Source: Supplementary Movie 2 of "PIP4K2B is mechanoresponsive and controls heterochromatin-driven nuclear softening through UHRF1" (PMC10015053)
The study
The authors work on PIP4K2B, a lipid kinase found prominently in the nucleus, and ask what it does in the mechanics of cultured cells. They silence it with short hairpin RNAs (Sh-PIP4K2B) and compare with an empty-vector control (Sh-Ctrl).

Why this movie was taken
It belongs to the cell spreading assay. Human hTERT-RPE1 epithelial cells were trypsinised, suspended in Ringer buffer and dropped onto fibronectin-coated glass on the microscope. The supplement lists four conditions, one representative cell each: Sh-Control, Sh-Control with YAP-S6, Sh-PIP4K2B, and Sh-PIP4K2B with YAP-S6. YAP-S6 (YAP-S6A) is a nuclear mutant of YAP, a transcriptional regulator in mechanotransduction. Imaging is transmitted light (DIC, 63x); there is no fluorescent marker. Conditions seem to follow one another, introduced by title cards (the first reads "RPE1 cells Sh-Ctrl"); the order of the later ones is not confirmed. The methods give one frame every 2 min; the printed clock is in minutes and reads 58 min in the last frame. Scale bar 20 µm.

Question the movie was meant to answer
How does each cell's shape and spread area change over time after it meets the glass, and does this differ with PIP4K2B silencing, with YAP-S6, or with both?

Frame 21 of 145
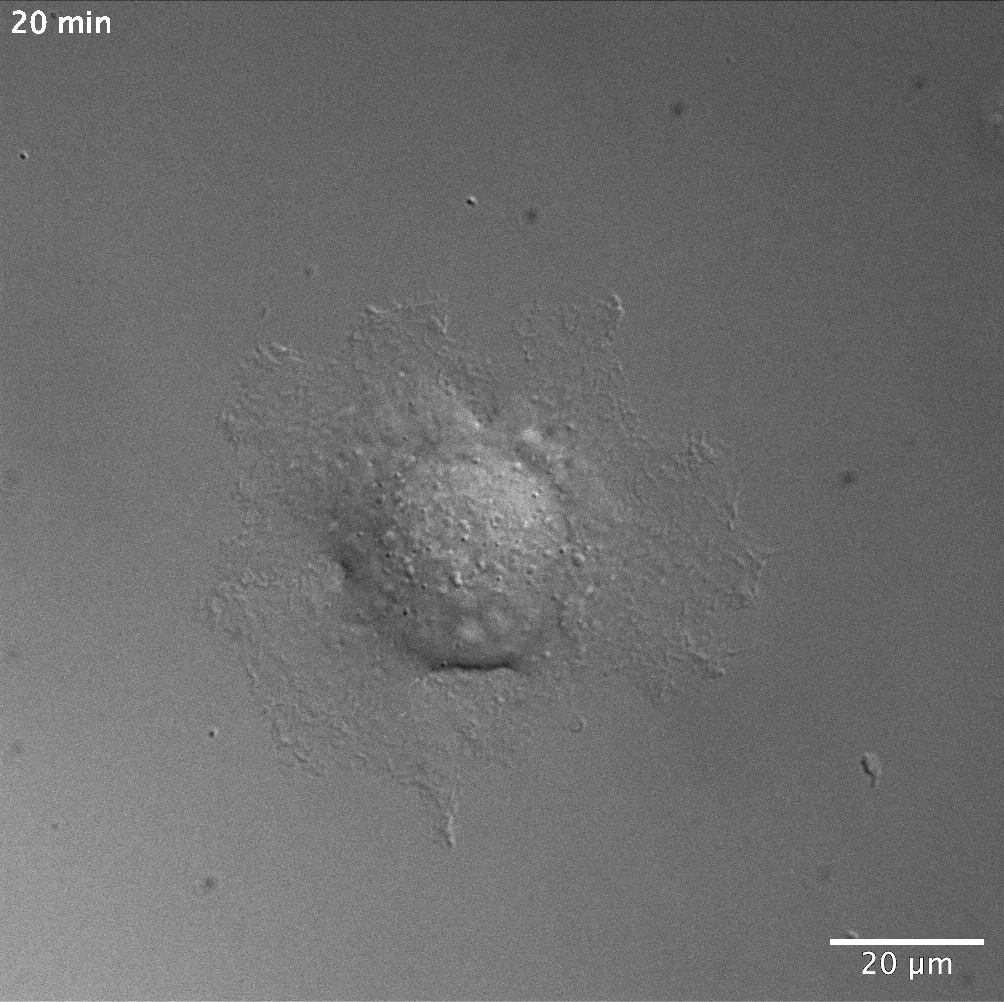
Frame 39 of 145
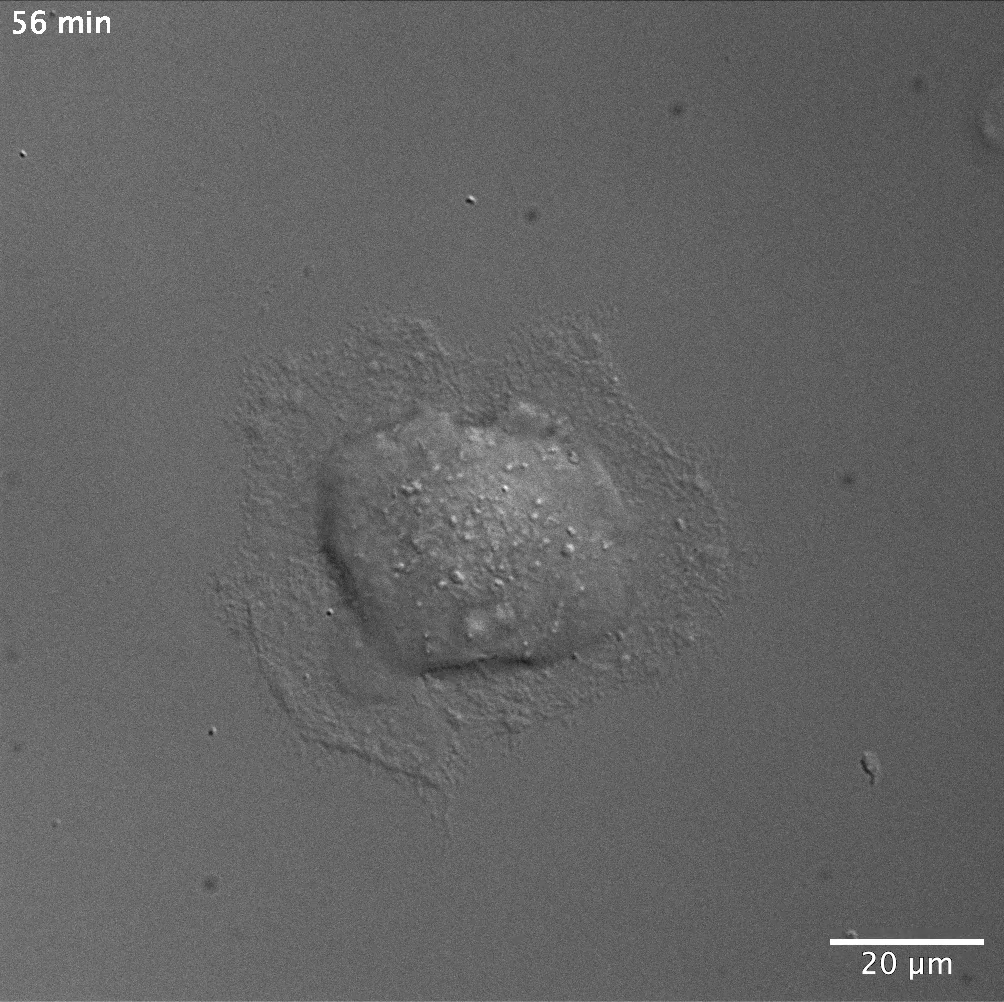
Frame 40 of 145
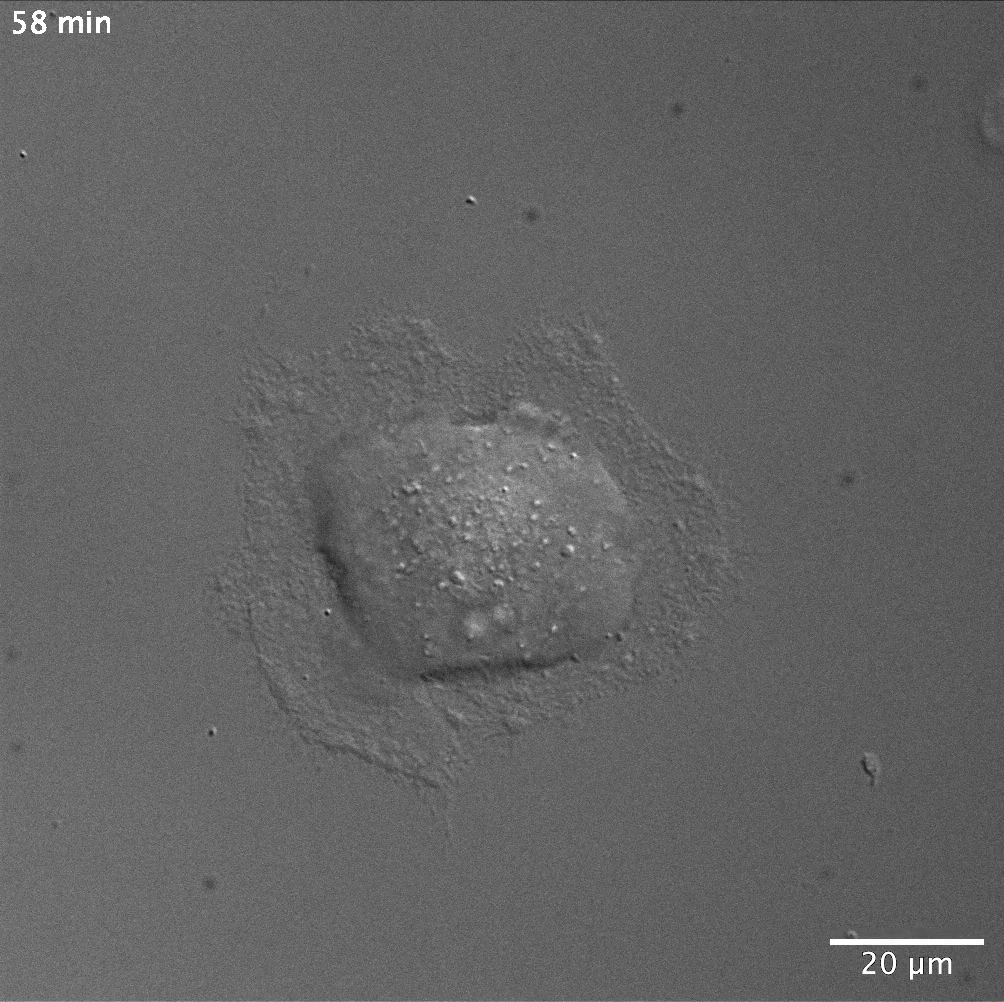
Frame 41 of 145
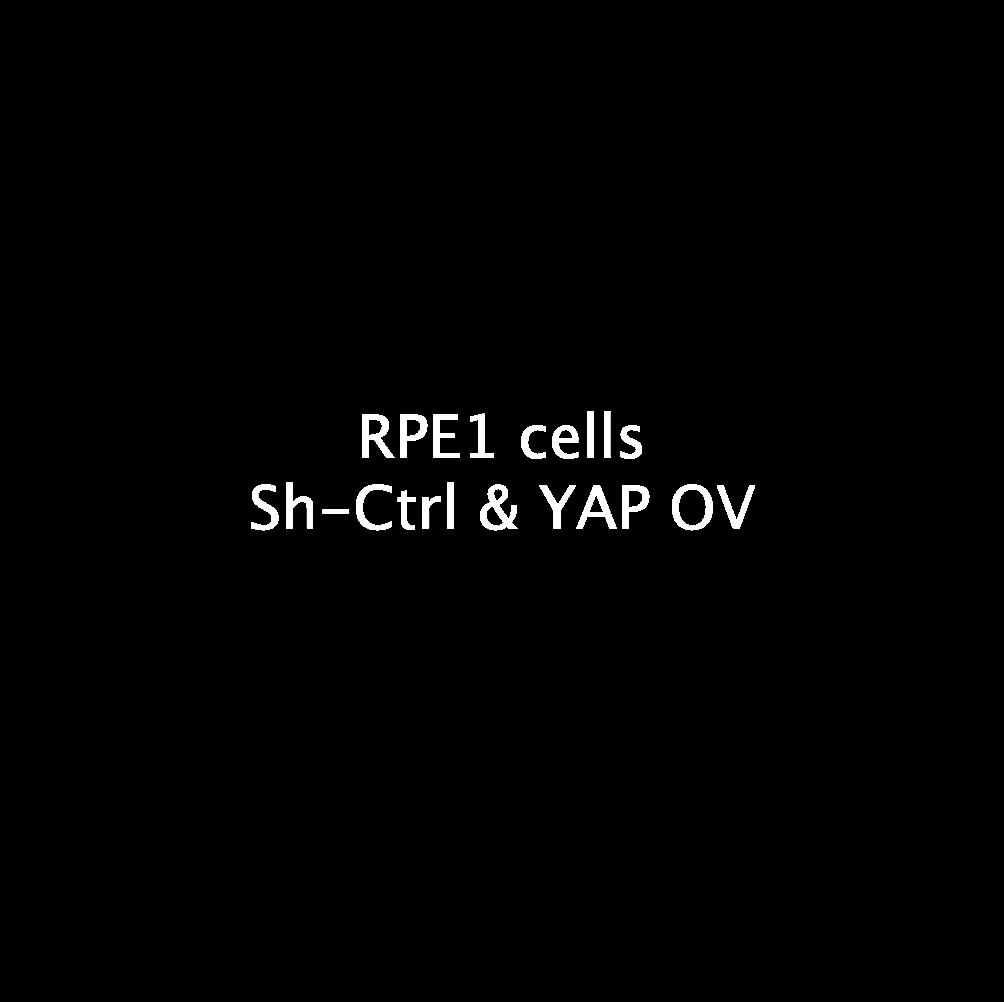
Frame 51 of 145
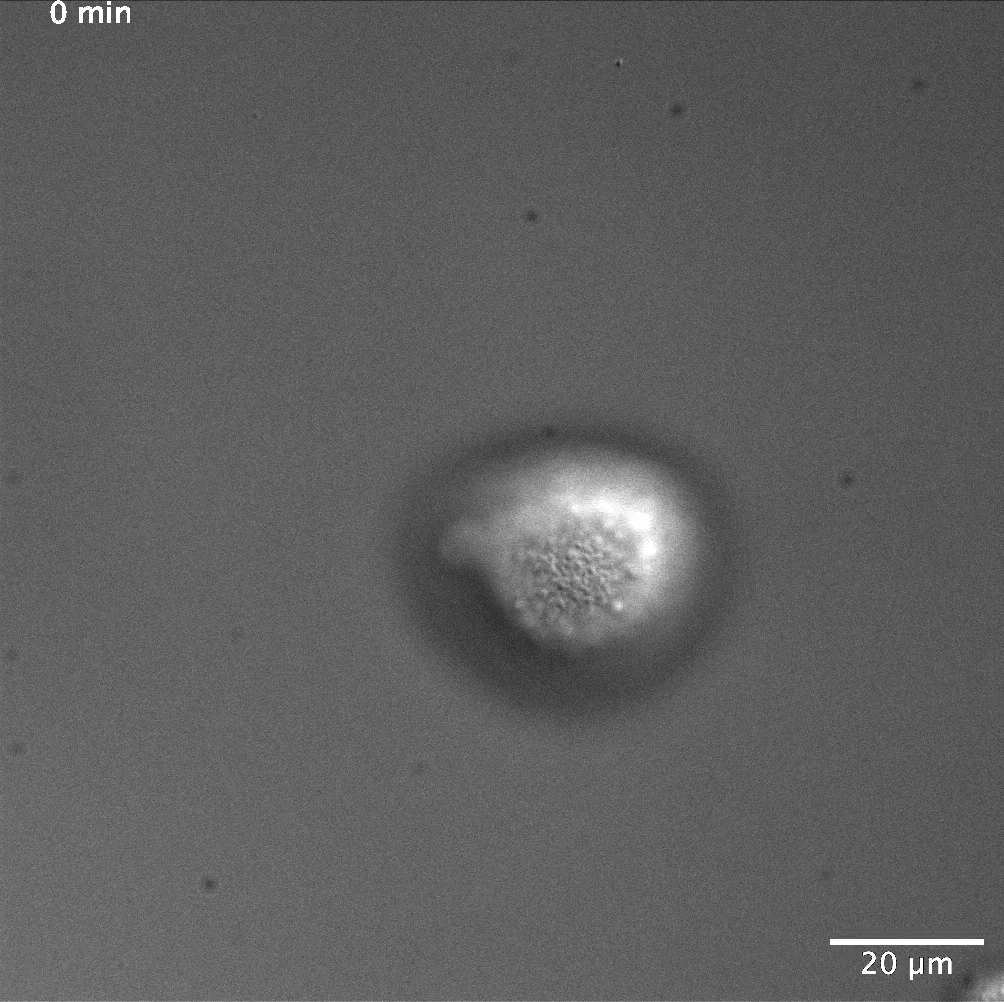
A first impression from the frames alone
The body flattens abruptly, about 30 min after the outer edge stopped advancing. Frames: the dome keeps its own border, about 26 µm across, from 12 to 44 min while outer area is flat. By 54 min it has become a single body about 40 µm wide, and the outer edge has not advanced. Established: cortical tension and membrane supply both limit spreading. Inference: the late, fast change looks more like a threshold event than slow creep. Possible causes are cortex yielding, loss of cortex-membrane linkage, or merging of bleb-like lobes. Real swelling in Ringer is an alternative, since DIC does not give height. Spread area measured at the outer edge would miss this step entirely.

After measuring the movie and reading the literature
Control cell stalls, then widens at its base
In one filmed control cell, after the outer edge had stopped, bulges around the central mound merged into one broad body while the particles in the mound barely moved apart.

What is missing comes first. Only 1 spread cell in the opened movies is filmed beyond 30 min, and the file has no marker of viability, height or volume. The cause cannot be tested here.

The first reader saw a real change in that control cell, but its description needs correcting. Until 44 min on the printed clock a round dome sits on a broad, thin lamella. Between 46 and 50 min the dome's border disappears, and by 58 min there is one smooth, angular body about 41 µm wide. The outer edge does not advance. Debris on the same glass stays equally sharp, so focus is not the explanation.

The dome does not abruptly flatten. Lobes at its base appear within the first 20 min, grow slowly and fuse at 46-50 min. With lobes counted at both times, the eye-traced outline grows about 26%, not 80%. All 47 core particles could be followed from 44 to 58 min and spread by only 2.8% (95% 0.2 to 5.3). A simulated 64% dilation was read as 63%. In 3 of 3 Movie 1 cells whose bodies lower during spreading, the same measure gives 9-31% in fewer frames, although one interval includes zero at the strict cut. It failed in the control cell with YAP, where too few particles could be followed. The body therefore widens at its margin, by lobes merging, around a core that hardly stretches. That is the seen part.

Why it happens is inference. The edge loses its ruffles by about 20 min, and the internal texture becomes nearly static (two-minute correlation 0.40 to 0.95). I lean, at 45%, to blistering or swelling of a stalled, perhaps failing cell. Against this, 2 of 2 knockdown cells also become static without lobes or fusion, so stillness is not evidence of damage by itself. A living cell whose cortex yields locally (30%) or ordinary late spreading of the cell body (20%) remain possible; falling slopes on the dome fit the latter.

The paper does not discuss this event in the passages found. Its Fig. 5F control panel, labelled 30', resembles frames 39-40 (56-58 min) rather than the 30-min frame. Either a label or a clock is off; if frames are one minute apart, all times halve. Supp. Fig. 8 shows other cell lines at low magnification. Basal blebs followed by flattening are already described in spreading MDCK cells. What remains is the late timing and the unstretched core, in one cell.

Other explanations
(a) Live-cell cortex yielding or membrane-cortex detachment, lobes fusing at constant volume: about 30%. It predicts the same lobes and fusion; it differs from the best explanation only in viability and volume, which DIC does not show. Lamella and contents being static count mildly against it.
(b) Ordinary late flattening or spread of endoplasm: about 20%. For: slopes on both sides of the dome fall (NE 0.396 to 0.302, SW -0.172 to -0.084; NE stays within its earlier range, SW leaves it), and outline area grows about 26%. Against: core dispersion of 2.8% is below the 9-31% in 3 of 3 cells that lower their bodies.
(c) Whole-dome threshold stretch, as in the title: under 5%. Core +2.8% against 26% or 80% expected if the core shared the outline change.
(d) Focus or illumination artefact: under 5%. Illumination drift at 14-44 min is real and spoiled my DIC integration.

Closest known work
Nearest, opened: PMC3728925, AFM of spreading MDCK II cells. Same: cortex opening near the substrate, cytoplasm flowing into large blebs low on the cell, later flattening and smoothing. Differs: blebs there start spreading; here lobes fuse after the edge has stopped, around a static core. What is left as new is only that timing and the unstretched core, in one cell.
Opened: PMC6310885: attachment, fast and slow spreading phases; blebbing for 1-3 h in Vero cells without microtubules. No late fusion in the passages read.
Opened: PMC9090331: volume falls during spreading, Latrunculin A gives large blebs; opposite sign if this cell swells.
Abstract only: PMC6391022, bleb growth by internal flow without volume change, favours rival (a); PMC11322923, drug-induced oncosis with swelling and blebbing, resemblance only; PMC3758302, swelling and blebbing are distinct processes in injured neurons.

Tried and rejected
Automatic outer mask by texture: threshold-dependent, failed on faint lamella; eye-traced outlines used. Optical-flow strain: core about 0, ring +0.7 to +1.4 %/min at 44-52 min, noisy early and without its own positive control. DIC integration for height: followed illumination drift (core 14.5 to 9.4 to 13.4 before the event), rejected. Particle dispersion in the Sh-Ctrl+YAP cell and in this cell at 4-20 min: too few tracks, no conclusion. Rising texture correlation as a marker of damage: rejected as non-specific, 2 of 2 knockdown cells do the same. Noise, fixed camera pattern and focus as its cause: insufficient, though core contrast rises (std 4.7 to 8.8) and early focus changes add a little.

